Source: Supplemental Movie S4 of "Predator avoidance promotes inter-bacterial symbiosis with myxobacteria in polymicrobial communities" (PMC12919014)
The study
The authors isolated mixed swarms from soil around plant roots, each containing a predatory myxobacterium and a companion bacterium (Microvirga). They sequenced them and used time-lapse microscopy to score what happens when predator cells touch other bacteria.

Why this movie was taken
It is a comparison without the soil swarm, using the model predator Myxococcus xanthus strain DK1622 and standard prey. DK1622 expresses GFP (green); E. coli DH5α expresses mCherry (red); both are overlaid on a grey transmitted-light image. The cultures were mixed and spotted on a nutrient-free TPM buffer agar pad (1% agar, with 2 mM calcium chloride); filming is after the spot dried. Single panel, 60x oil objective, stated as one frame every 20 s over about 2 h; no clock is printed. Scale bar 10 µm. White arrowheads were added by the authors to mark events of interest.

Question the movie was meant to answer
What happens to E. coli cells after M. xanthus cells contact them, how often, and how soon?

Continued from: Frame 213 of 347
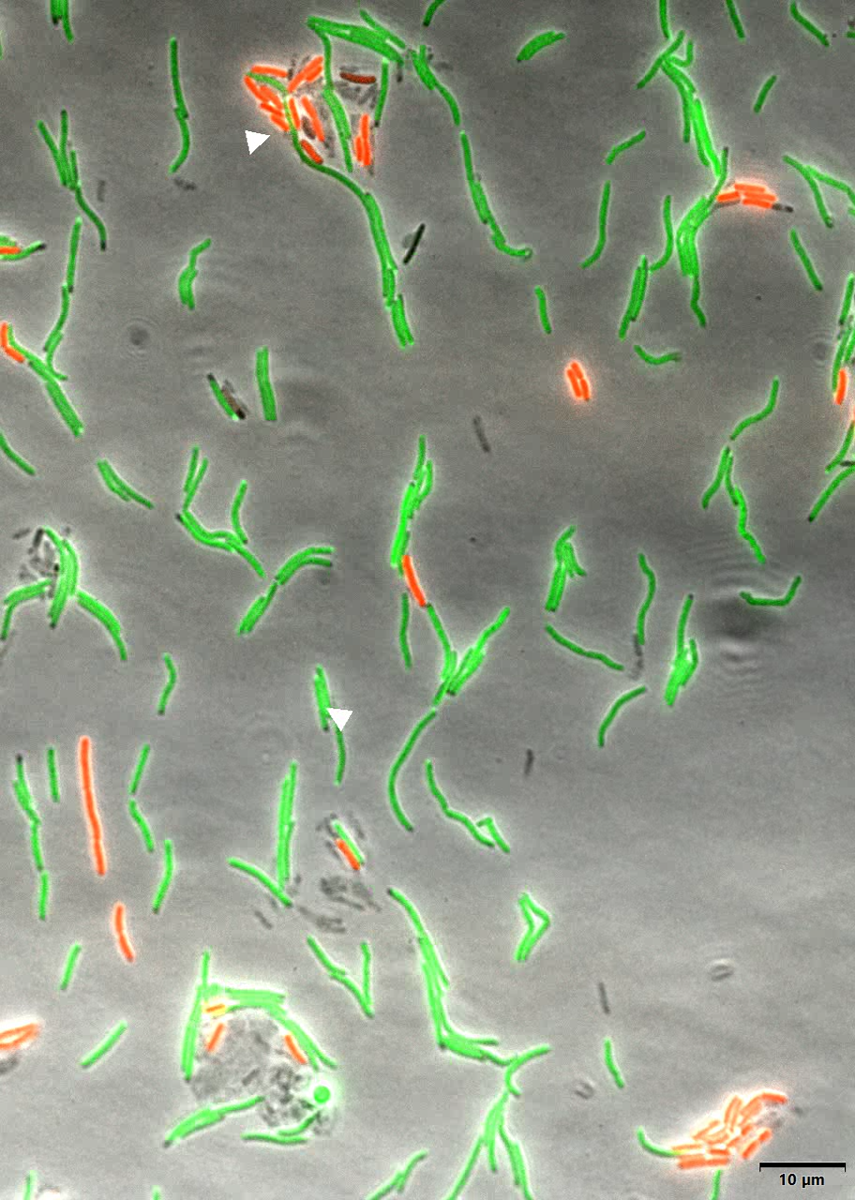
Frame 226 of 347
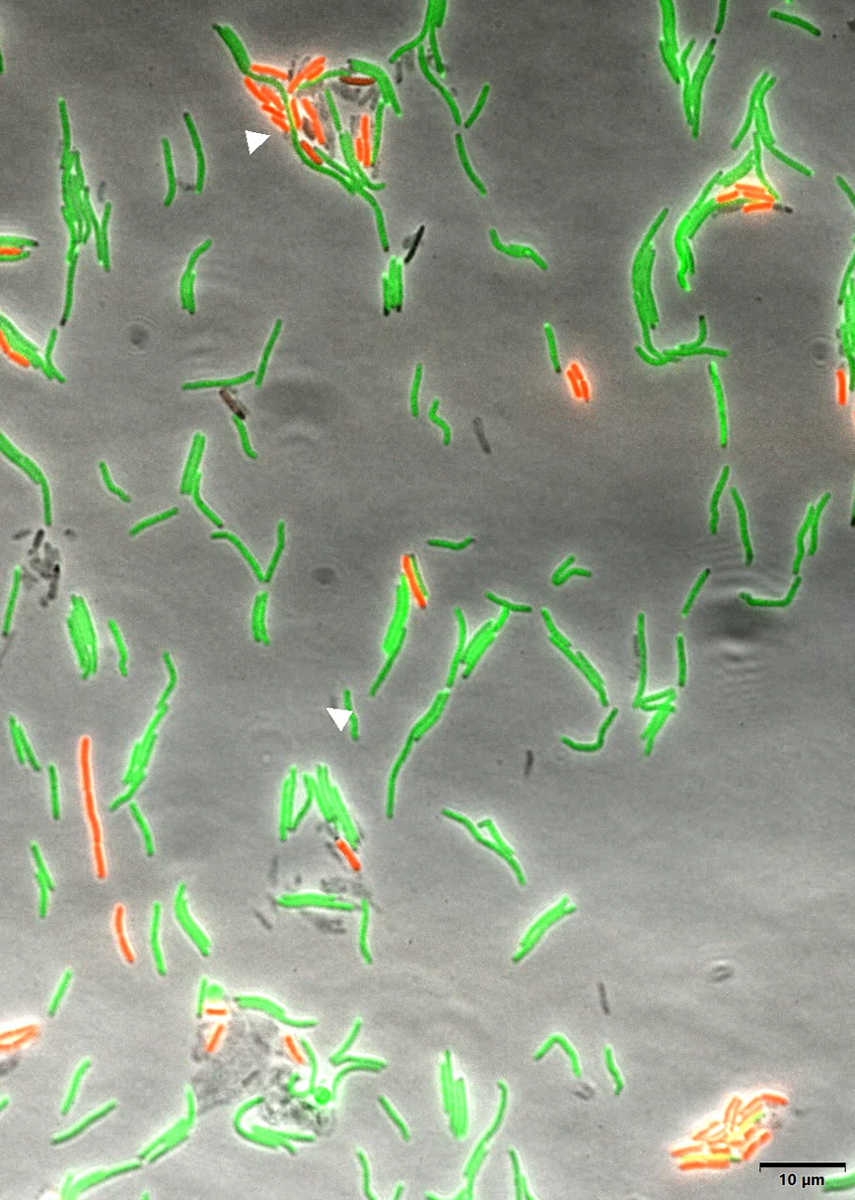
Contact is common over these four minutes, but I see no clear new loss of mCherry, so touch and killing remain uncoupled. The isolated *E. coli* pair shows this best: a predator reaches it, lies along one side and curls round the lower end for about two and a half minutes, and then backs away, leaving both prey bright. *M. xanthus* reverses direction regularly in other work, so such visits may simply end before the killing machinery engages.

Longer contact also fails here. Predators stay against the central resistant prey, ending with one along each flank, and new arrivals gather beside the last prey of the lower microcolony. In the lower-right microcolony, a predator moves from the edge in among the prey, yet these keep their mCherry so far.

Predators leave the old remains on the left, and the ring around the bottom mound breaks up. A round GFP-positive cell stays at that mound, probably a predator that has lost its rod shape through wall damage.

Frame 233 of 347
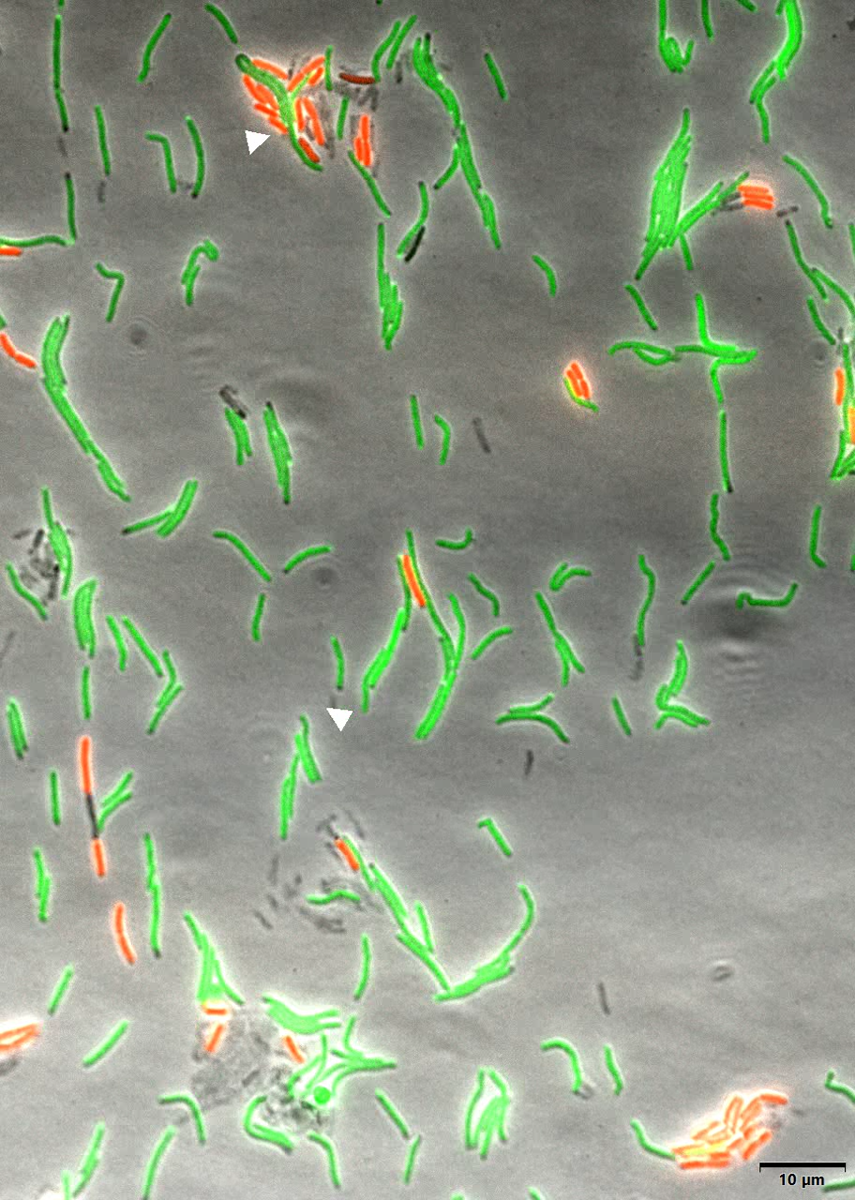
Killing resumes, and the long *E. coli* filament on the left, until now untouched, gives the cleanest timing yet. A small predator group reaches its flank with one or two cell poles and stays there for roughly 80 s. The segment at the contact then loses its mCherry within a single 20 s step and turns into a grey rod, while the segments on both sides stay bright. The delay followed by abrupt loss fits machinery that must assemble before the envelope fails suddenly. The sharp limits indicate a chain of cells already closed off by septa, so each neighbour needs its own breach. Contact at a predator's pole evidently can be enough.

In the upper-right microcolony, a prey cell at the predator-packed end also appears to go grey, with its neighbours intact. Yet the isolated pair, now with a predator curled against it, the central prey flanked on both sides, and the lower microcolony's last cell all keep their mCherry, so similar contacts still end differently.

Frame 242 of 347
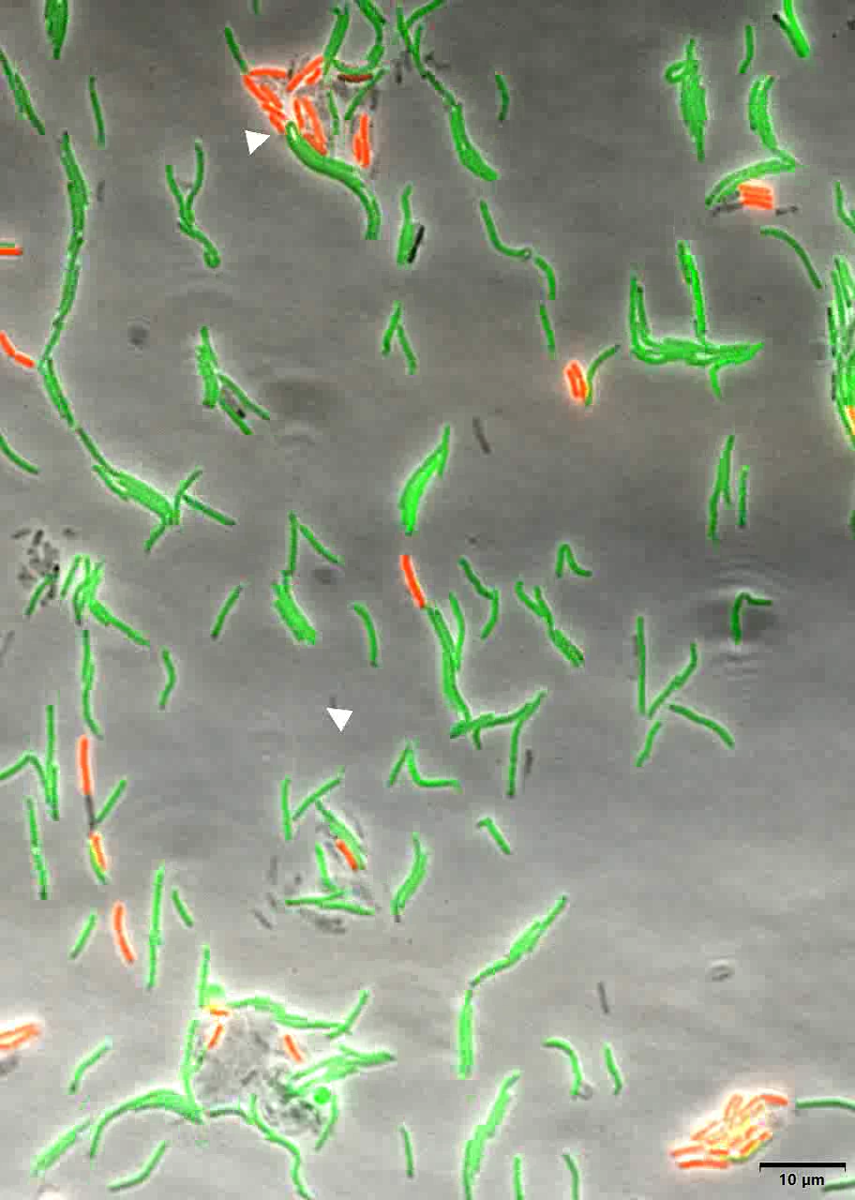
The predator that had been beside the newly killed segment of the *E. coli* filament appears to move on to the next living one. Within about 40 s a *M. xanthus* cell lies along the lower segment and stays for roughly two minutes, while another keeps a pole near the grey segment. The lower segment still holds its mCherry, as does the upper one, which supports separate, septum-sealed compartments. This contact already outlasts the roughly 80 s before the first kill, so that delay is not fixed.

Other contacts break without killing. Predators slide off the flanks of the central resistant prey, leaving mainly an end contact, and the stream wedged into the upper microcolony withdraws to its edge; both leave bright prey behind. The isolated pair and the lower microcolony's last cell also survive as predators are replaced.

At the right edge, one prey cell seems to lose its mCherry in the last minute, though crowded predators could be masking it.

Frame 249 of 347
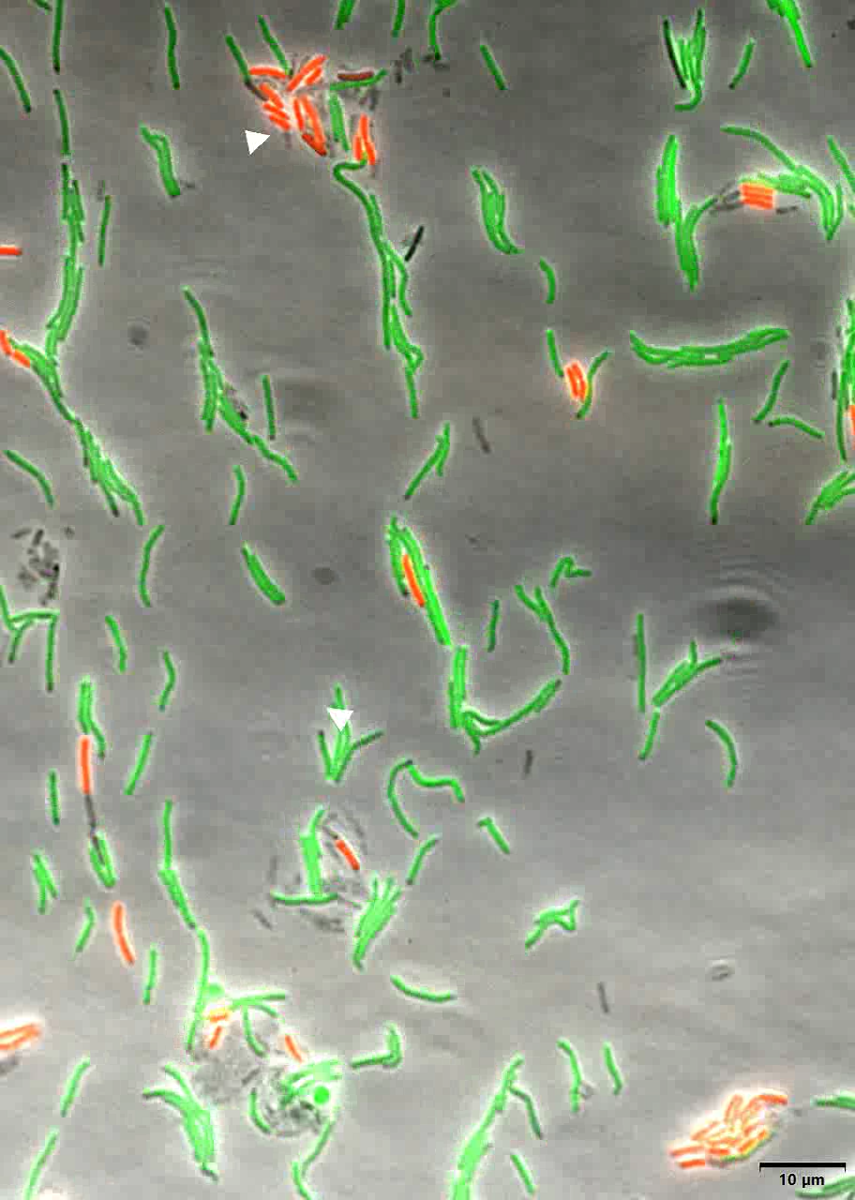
The predators now kill a second segment of the *E. coli* filament on the left. The lower segment, with *M. xanthus* alongside it for about four minutes, loses its signal over the last 40 s; predators overlap part of it, but a grey stretch is exposed where prey signal had been. The first segment took roughly 80 s of contact, so the wait varies several-fold between neighbours in one chain while the final loss is fast both times. Probably the slow, variable step is engaging the killing machinery. The upper segment stays bright, again supporting sealed compartments.

The upper microcolony gives a cleaner case: a lone predator rests one pole against its outermost cell for about 80 s, then that prey loses its mCherry in one 20 s step while the cells around it stay bright. The predator does not leave. A single pole contact, held still, is thus enough. In the lower-right microcolony, one outer cell goes grey at the very end beside a predator sliding along its flank.

The central resistant prey is approached end-on by a predator group that slides along both flanks, yet it keeps its mCherry. The isolated pair also survives a second predator pressing its other side for over a minute.

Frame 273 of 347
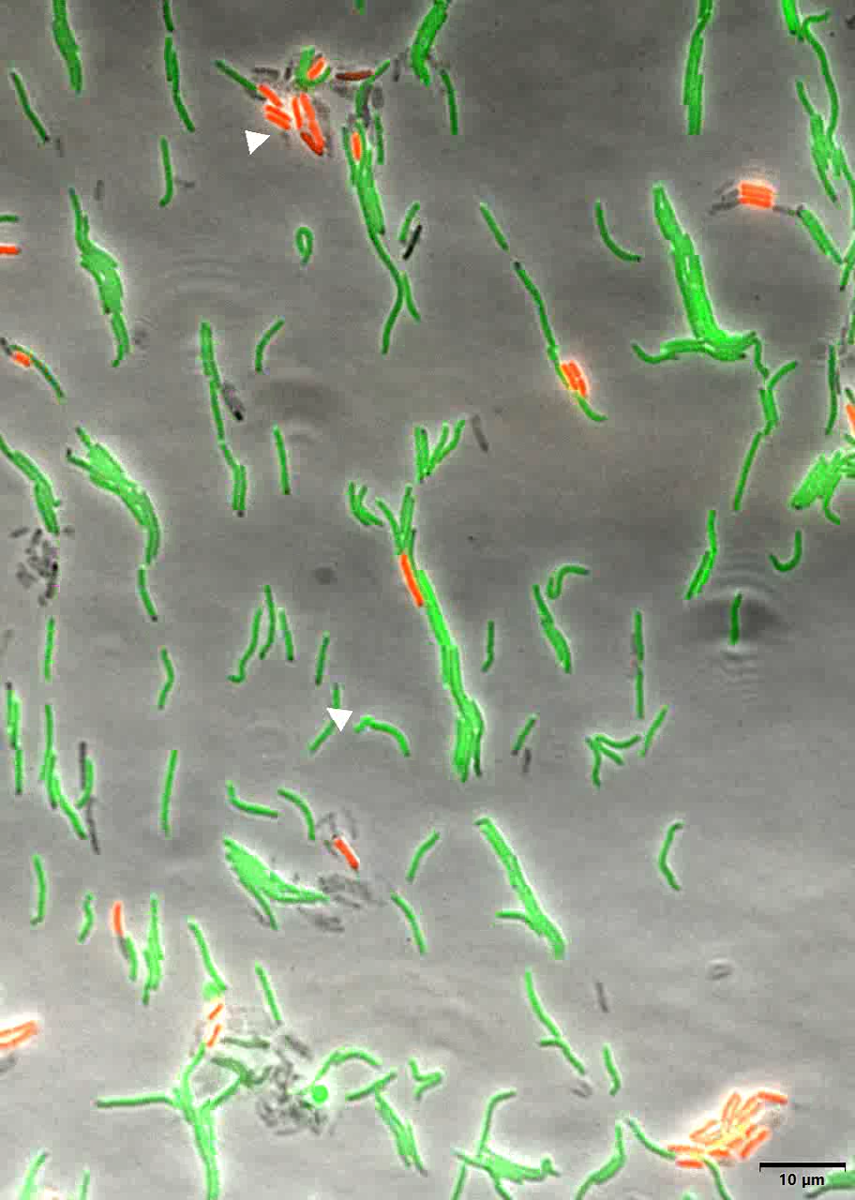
Killing accelerates over these eight minutes, again one compartment at a time. The upper segment of the left-hand *E. coli* filament, the last living one, turns grey in one 20 s step about a minute before the end with *M. xanthus* close alongside, so neighbours in one chain died at separate times. The long prey cell below it, previously untouched, follows suit: predators arrive roughly three minutes before the end, then its lower half loses mCherry while its upper half stays bright, again suggesting a closed septum.

In the upper microcolony, the lone predator that had just killed the outermost cell keeps its pole in place and the next cell it touches goes dark about a minute in, so one predator can kill two prey within about two minutes. Predators wedged in from the other side leave further cells grey, and one on the right flank goes dark around minute six. At the bottom mound, a prey cell disappears after a predator overlaps it; a left-edge cell also seems lost.

By contrast, a predator lies along the isolated prey pair for over five minutes without killing it, so even sustained contact is insufficient here. The central resistant prey and the lower microcolony's last cell also survive, while the upper-right group loses most of its predators and no prey.

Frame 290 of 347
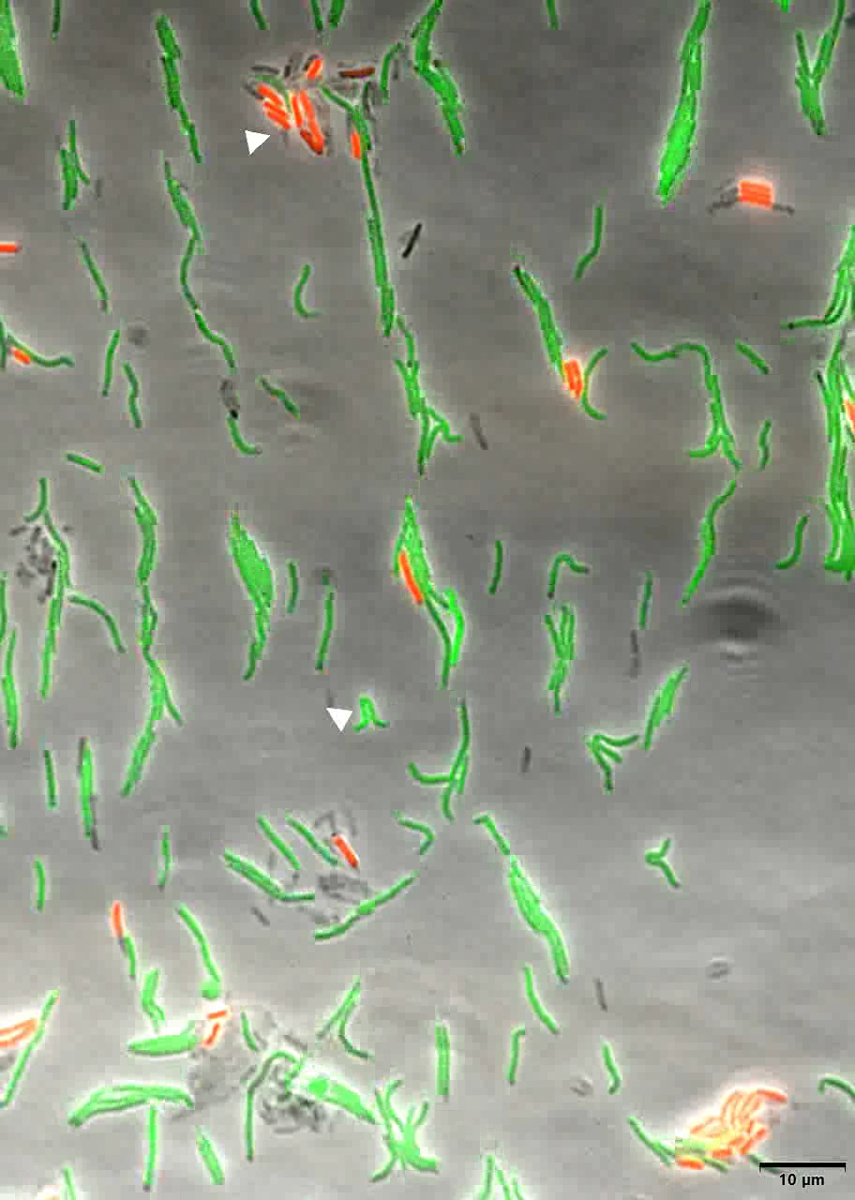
After the recent burst, killing stalls. Over nearly six minutes I see no clear new loss of mCherry, although predators remain against many prey. The isolated *E. coli* pair is the strongest case: one *M. xanthus* cell stays wedged against it for several minutes, then a chain of predators arrives at one end and others swing in along its flank from a splitting raft, yet both prey stay bright. More partners and a longer wait thus do not raise the odds much here; probably the contact is rarely stable enough to engage the machinery, or these prey resist it. mCherry reports only leakage, so subtler damage could go unseen.

The surviving half of the half-killed cell on the left also persists, with a predator against its dead end, so its septum still appears to hold. The central resistant prey is flanked on both sides again, and predators push into the lower-right microcolony's edge, both without evident loss. The now unattended upper-right prey remain intact.

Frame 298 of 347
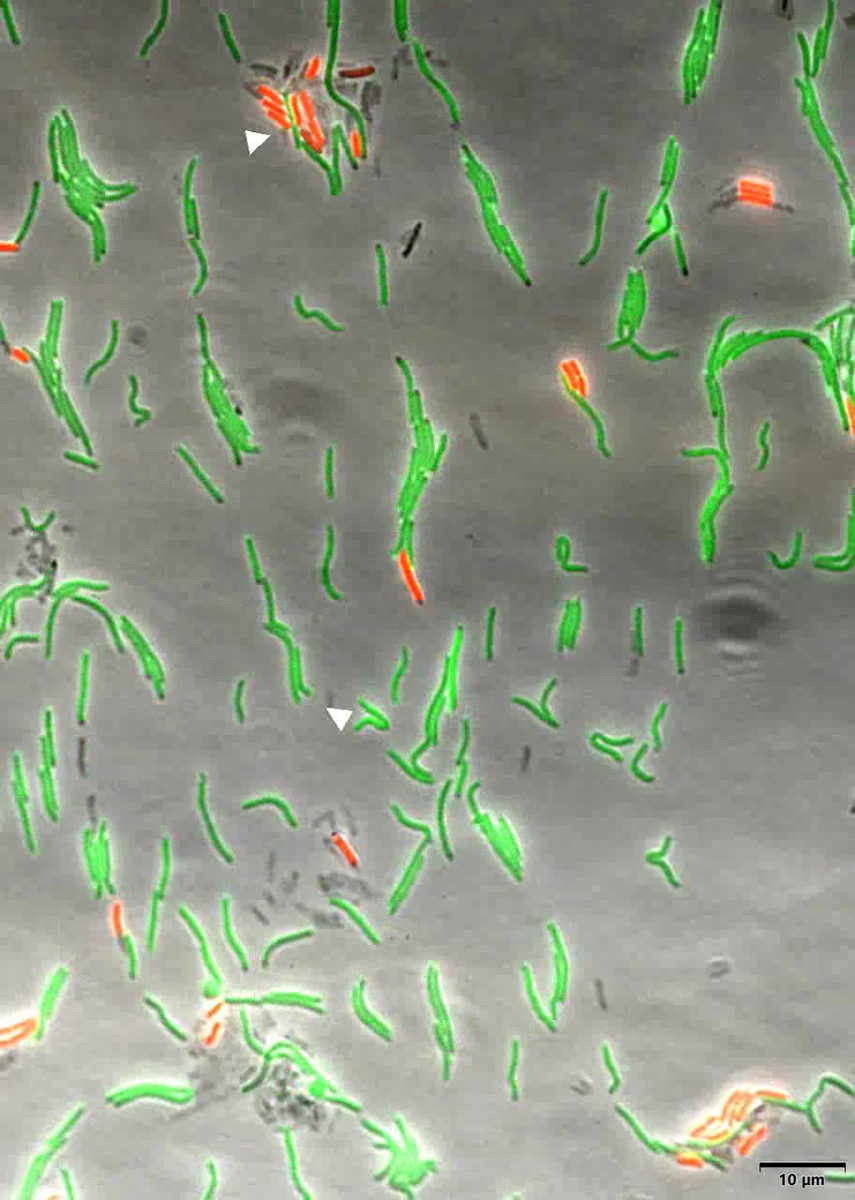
The lower-right microcolony now loses at least two prey cells together. Predators push along its lower edge and in among its cells, and about a minute into this interval grey rods appear within one 20 s step at the lower row and the right side, beside neighbours that stay bright. This group had been flanked for most of the movie with few losses, so packing did not protect it; predators probably needed longer to gain effective contacts. Crowding and prey displacement make the exact count uncertain.

Elsewhere contacts turn over without killing. The central resistant *E. coli* cell is left bare and still mCherry-positive, then within about 20 s another *M. xanthus* stream reaches one end. At the isolated pair, the predator chain glides off and only one cell stays against the far end, with both prey intact. Two prey beside the bottom mound are briefly overlain by a converging predator group and emerge still bright, so masking there should not be scored as death.

In a predator pack passing near the upper right, one *M. xanthus* cell begins to bulge along its length in the last minute while keeping its GFP, probably because its wall has weakened locally.

